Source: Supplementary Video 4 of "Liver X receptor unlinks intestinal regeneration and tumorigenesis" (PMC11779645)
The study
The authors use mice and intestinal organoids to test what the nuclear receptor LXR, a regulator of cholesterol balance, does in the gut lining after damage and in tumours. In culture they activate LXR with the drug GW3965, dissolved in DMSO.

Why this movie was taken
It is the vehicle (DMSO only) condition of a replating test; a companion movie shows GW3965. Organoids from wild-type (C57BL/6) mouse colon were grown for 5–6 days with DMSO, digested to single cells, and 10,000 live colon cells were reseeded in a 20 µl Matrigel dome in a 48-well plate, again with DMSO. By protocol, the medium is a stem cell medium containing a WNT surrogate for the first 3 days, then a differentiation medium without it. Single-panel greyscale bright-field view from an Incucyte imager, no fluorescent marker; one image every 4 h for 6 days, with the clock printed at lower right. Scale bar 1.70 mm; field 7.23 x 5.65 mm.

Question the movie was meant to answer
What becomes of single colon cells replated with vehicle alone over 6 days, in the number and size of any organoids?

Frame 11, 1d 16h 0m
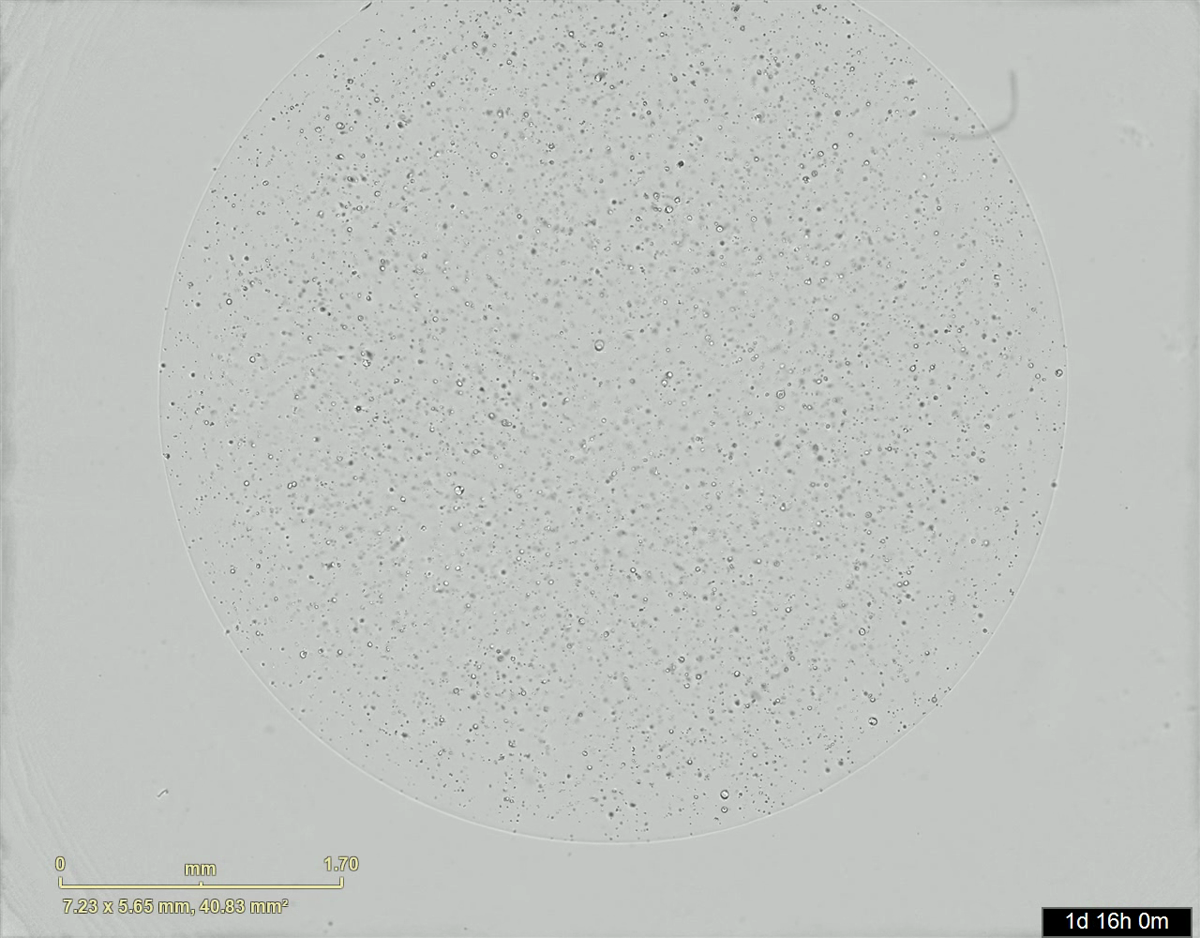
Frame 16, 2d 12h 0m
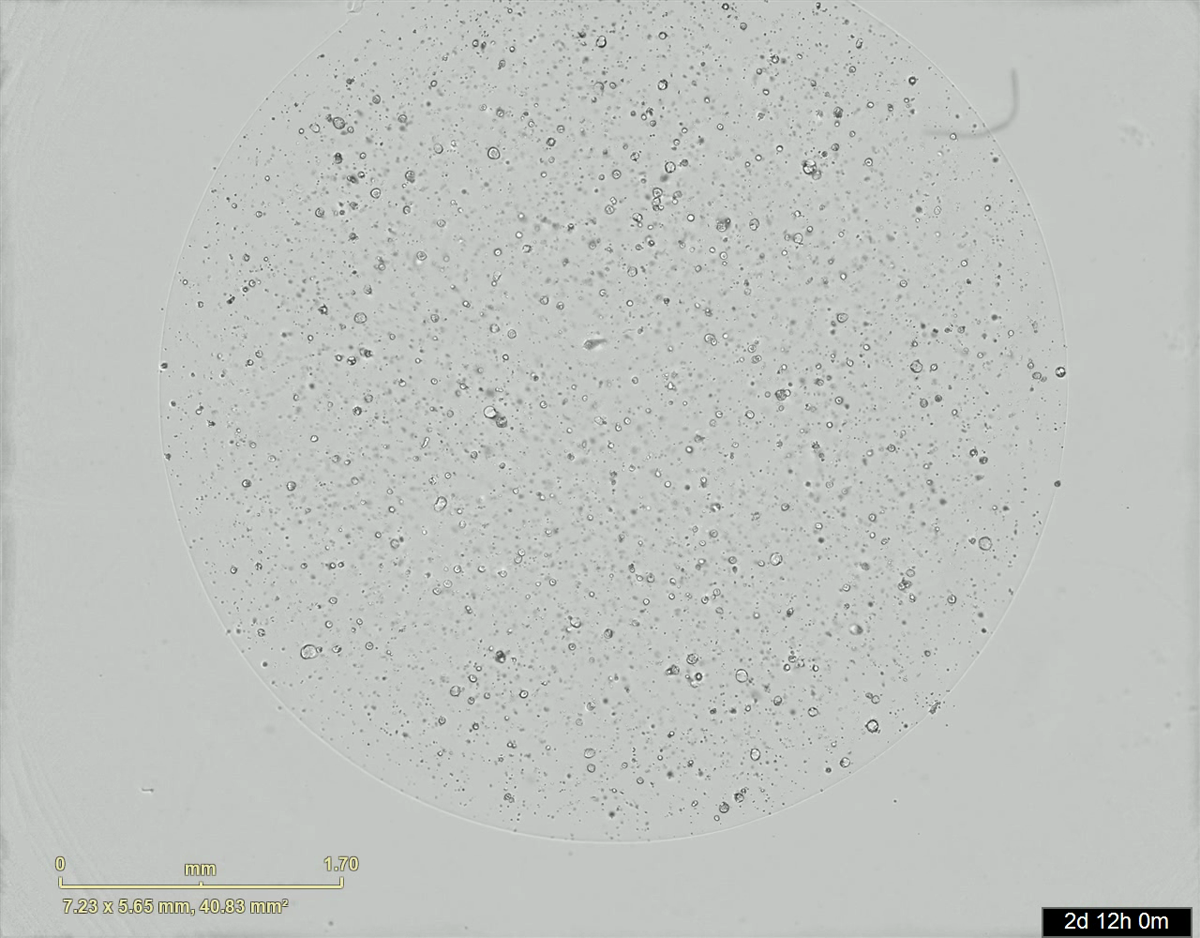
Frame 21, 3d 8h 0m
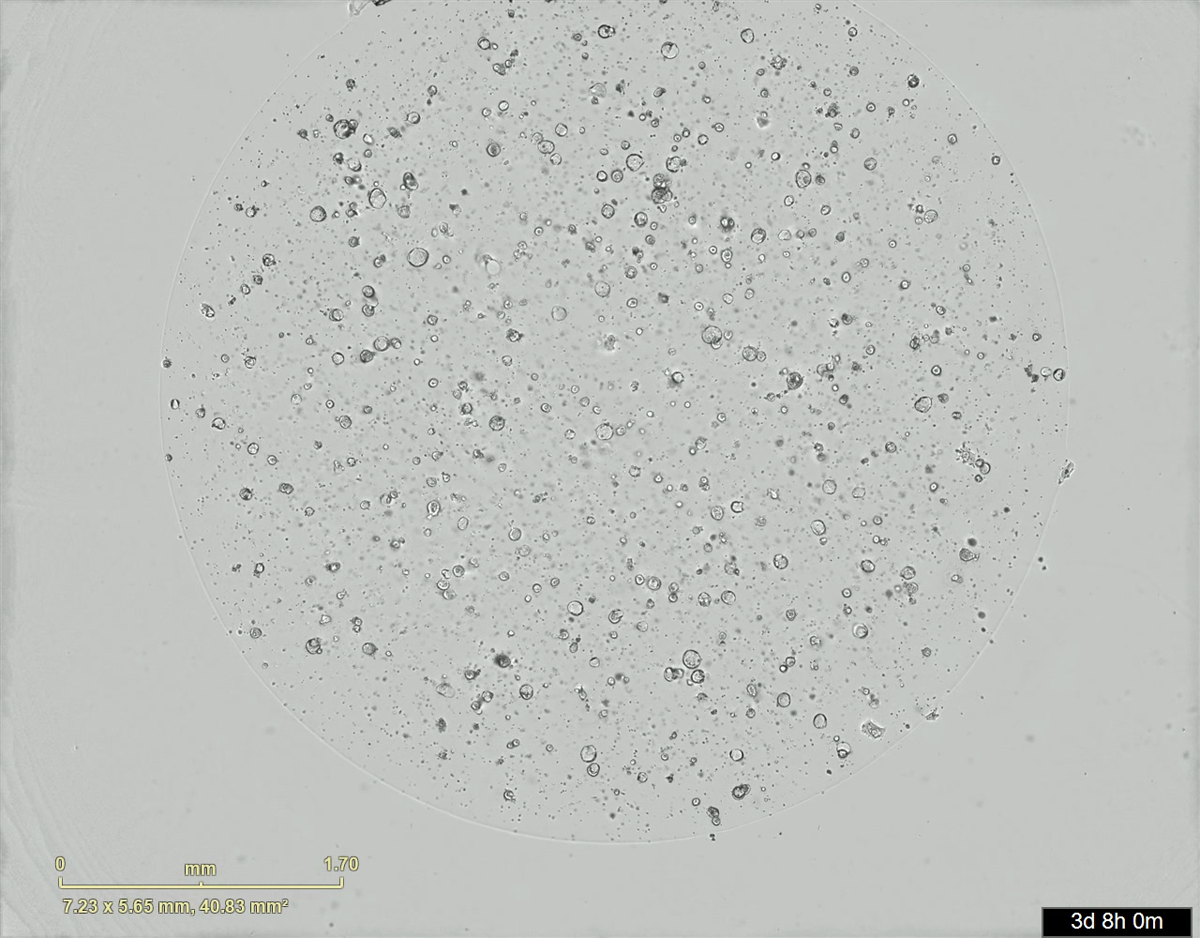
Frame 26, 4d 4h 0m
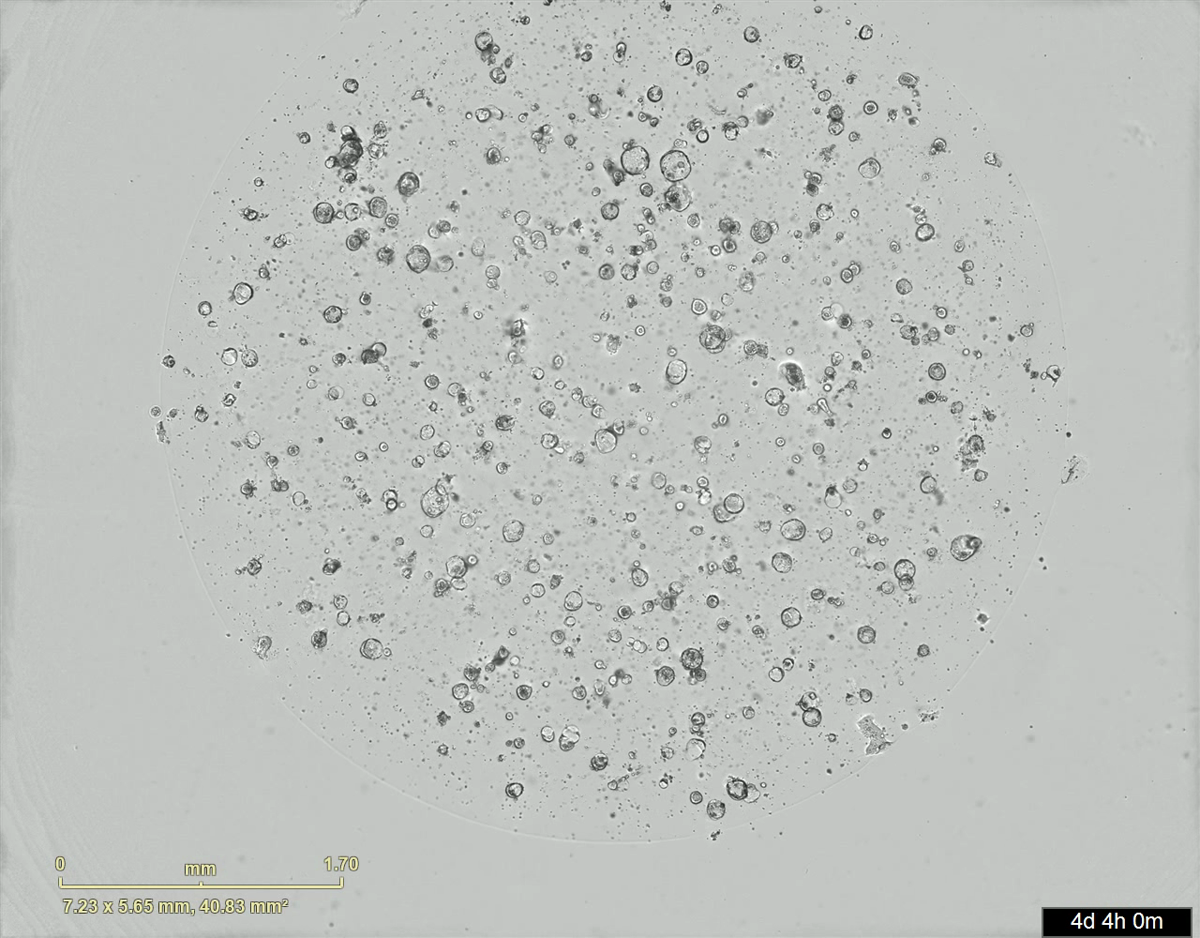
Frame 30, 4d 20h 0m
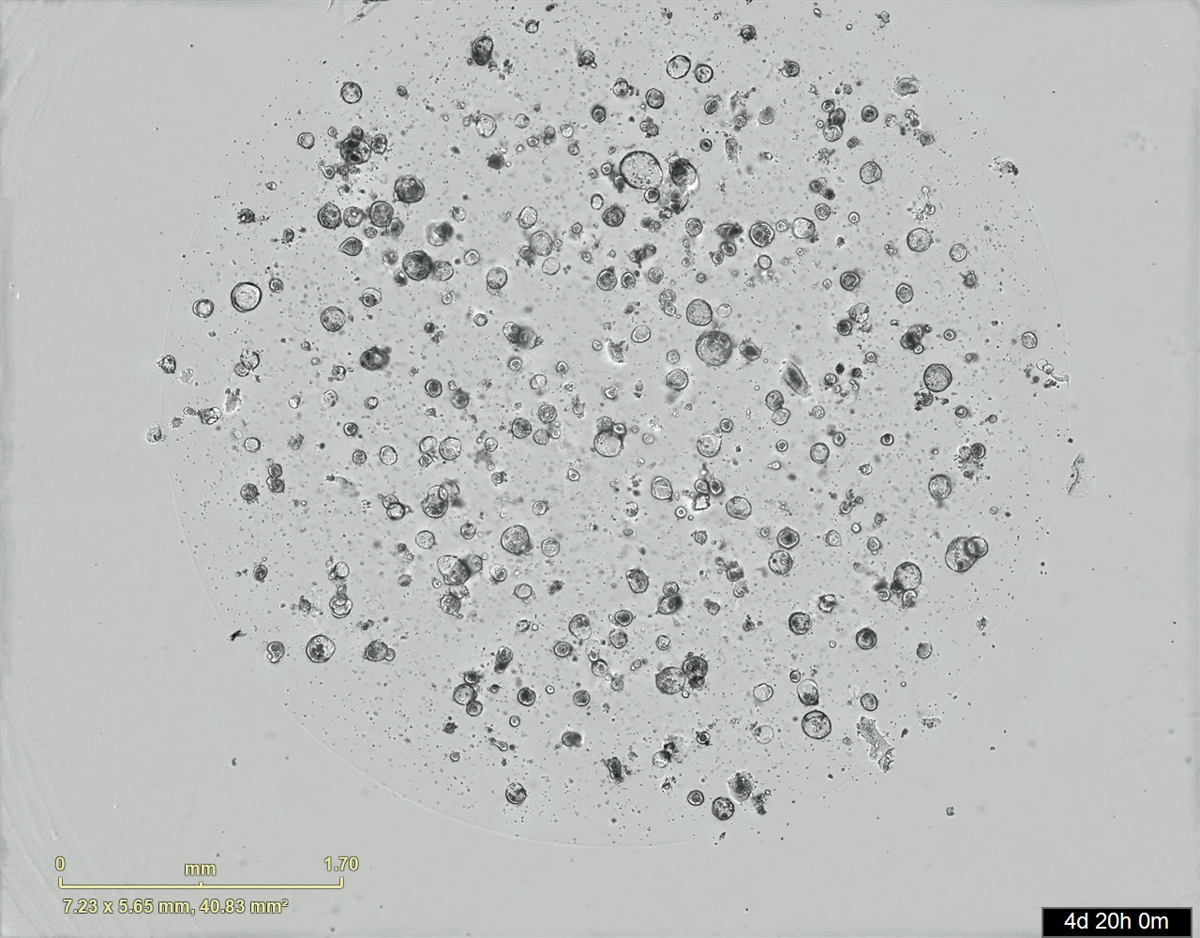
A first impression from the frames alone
Earliest cyst appears to refill after its first collapse, collapse again, and end as a flat patch in the dome interior. Seen: the cyst inflates to 2d 0h, is folded or dark by 2d 4h-2d 8h and smeared at 2d 12h. An oval, rimmed body stands in the same place at 2d 16h-2d 20h. It is a fuzzy smear again at 3d 0h, then a pale irregular patch that persists for days and looks jagged around 5d 4h-5d 8h. This corrects the summary, which starts collapse-refill cycles at 3d 8h, and shows flattening away from the dome edge. Inference: a very small epithelium can already reseal and pump. The second failure falls in the interval of the probable medium change, so a mechanical or osmotic trigger is possible. Repeated failure may lead from cyst to sheet.

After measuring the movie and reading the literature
A small gut cyst collapses, refills, then flattens
One early hollow ball of mouse colon cells deflated, regained a cyst-like bright centre and dark rim within 12 hours, lost it again around day 3, and ended as a ragged patch that enlarged until at least day 4.7.

First, the limits. This is one organoid, imaged every 4 h without a lumen dye, membrane label or depth information. Rupture, resealing, pumping and attachment to a surface are therefore inferences.

What is seen is clear. A ring about 60 µm wide on day 1 grows to about 105 µm by 2d0h while travelling about 100 µm past still debris. By 2d4h it is a pale folded remnant with less than half the projected area. It becomes a fuzzy dark body, then at 2d16h to 2d20h a sharply rimmed oval. At 3d0h the rim is lost and the area jumps to 18,767 µm2. From 3d8h a textured patch stays nearly in place and enlarges to 28,932 µm2 by 4d16h; by eye it lasts to day 6.

The first reader's refutation test favours one organoid: centroids 8 µm apart at 2d12h and 2d16h, a shared protrusion and no other candidate of that size. Neighbours keep constant sharpness, so it is not a field focus artefact.

Did it refill? Two measurements disagree. Outline area did not rise between 2d12h and 2d16h (12,088 to 10,818 µm2). But core-minus-rim brightness goes from +50 through negative values to +28, matching the median of +27 in 19 objects of similar size, then falls to -30. A re-formed lumen is likely, with a depth change still possible. The second event is better called flattening than collapse.

It coincides with a 3-pixel image jump near the stated medium change, but other jumps occur and the first failure has none. Handling is a possible trigger for the second only.

Counts keep the claim narrow. Among 369 large tracks here, the screen gave 6 abrupt drops and one convincing deflation and refill. The full sequence appears in 0 of 2 other movies. In the GW3965 well, one organoid becomes a fuzzy patch after a single collapse, and another spreads before regaining a rim. The small-intestine movie shows collapses without this sequence. So repeated collapse is not shown to be needed for flattening; contact with a surface could explain both.

The paper reports only plating efficiency and total area, and the supplements read add no single fates. Collapse and re-expansion of small organoids is documented in PMC7903752, and movement through Matrigel in PMC6514079. What remains is an early colon example ending as a patch, correcting the timing within this movie but supporting no general rule.

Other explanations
1. Another organoid came into focus at 2d16h (about 5%). For: 4 h gaps. Against: 8 µm centroid step, shared protrusion, no other candidate of that size. 
2. No true refill: the body rounded up, contracted or moved in depth (about 20%). For: area 12,088 µm2 before and 10,818 µm2 after. Against: core-rim contrast turns from -12 to +28, equal to similar-sized objects; a change of depth alone could still alter contrast, so this is not excluded. 
3. Field defocus, drift or display change. Against: neighbours stay sharp and shifts were registered out. Excluded as the main cause. 
4. Late patch is unrelated debris. Against: continuous with the body and enlarging; the adjacent small organoid may contribute after 4d20h. 
5. Repeated collapse causes flattening. Counts speak against a rule: 1 case here; in GW3965 (419,561) gives a fuzzy patch after one collapse with no refill, and (1069,540) was patch-like before regaining a rim. Contact with a surface could cause both leak and spreading.

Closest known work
Nearest: PMC7903752 (opened). Mouse pancreas and human cholangiocarcinoma organoids inflate, suddenly collapse and expand again; small ones (<400 µm) oscillate more; modelled as osmotic rupture; individual events last 30 min to 2 h; clusters can migrate about 10 µm/h before organoid formation. Same: collapse with re-expansion, and early movement. Differs: tissue, none in the first 80 h in its three analysed organoids, and no spreading into a patch in the passages read. Left as new: an example in 2-day, about 100 µm colon organoids and the ending as a patch. 
PMC6514079 (opened): about 10% of chicken intestinal organoids move through Matrigel at 10-20 µm/h; here steps of 6-14 µm/h. No collapse-to-patch sequence in the passages read. 
PMC11999871 (abstract only): lumen volume affects intestinal organoid shape; bulged and budded states, not flattening. 
PMC6094565 (abstract only): mouse intestinal cells as 2D monolayers or 3D spheroids. 
A 2021 study of inflation-collapse in intestinal organoids is recalled but the search did not return it: an untested lead.

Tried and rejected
Field shift and neighbour sharpness: defocus rejected as the cause. Local debris registration: no gel flow matching the early travel. Area as a test of refilling: came out against a volume gain between 2d12h and 2d16h; core-rim contrast came out for it. Automated collapse-refill screens in three movies: recover the target but several hits are tracking swaps, neighbours moving or focus changes, so they give no true frequency. Fuzzy-dark blob detector: finds the target at three stages among many other faint blobs, not used as a rate. Brightness minimum for the hook mark: uninformative. Area after 4d20h: mask failed, not quoted.

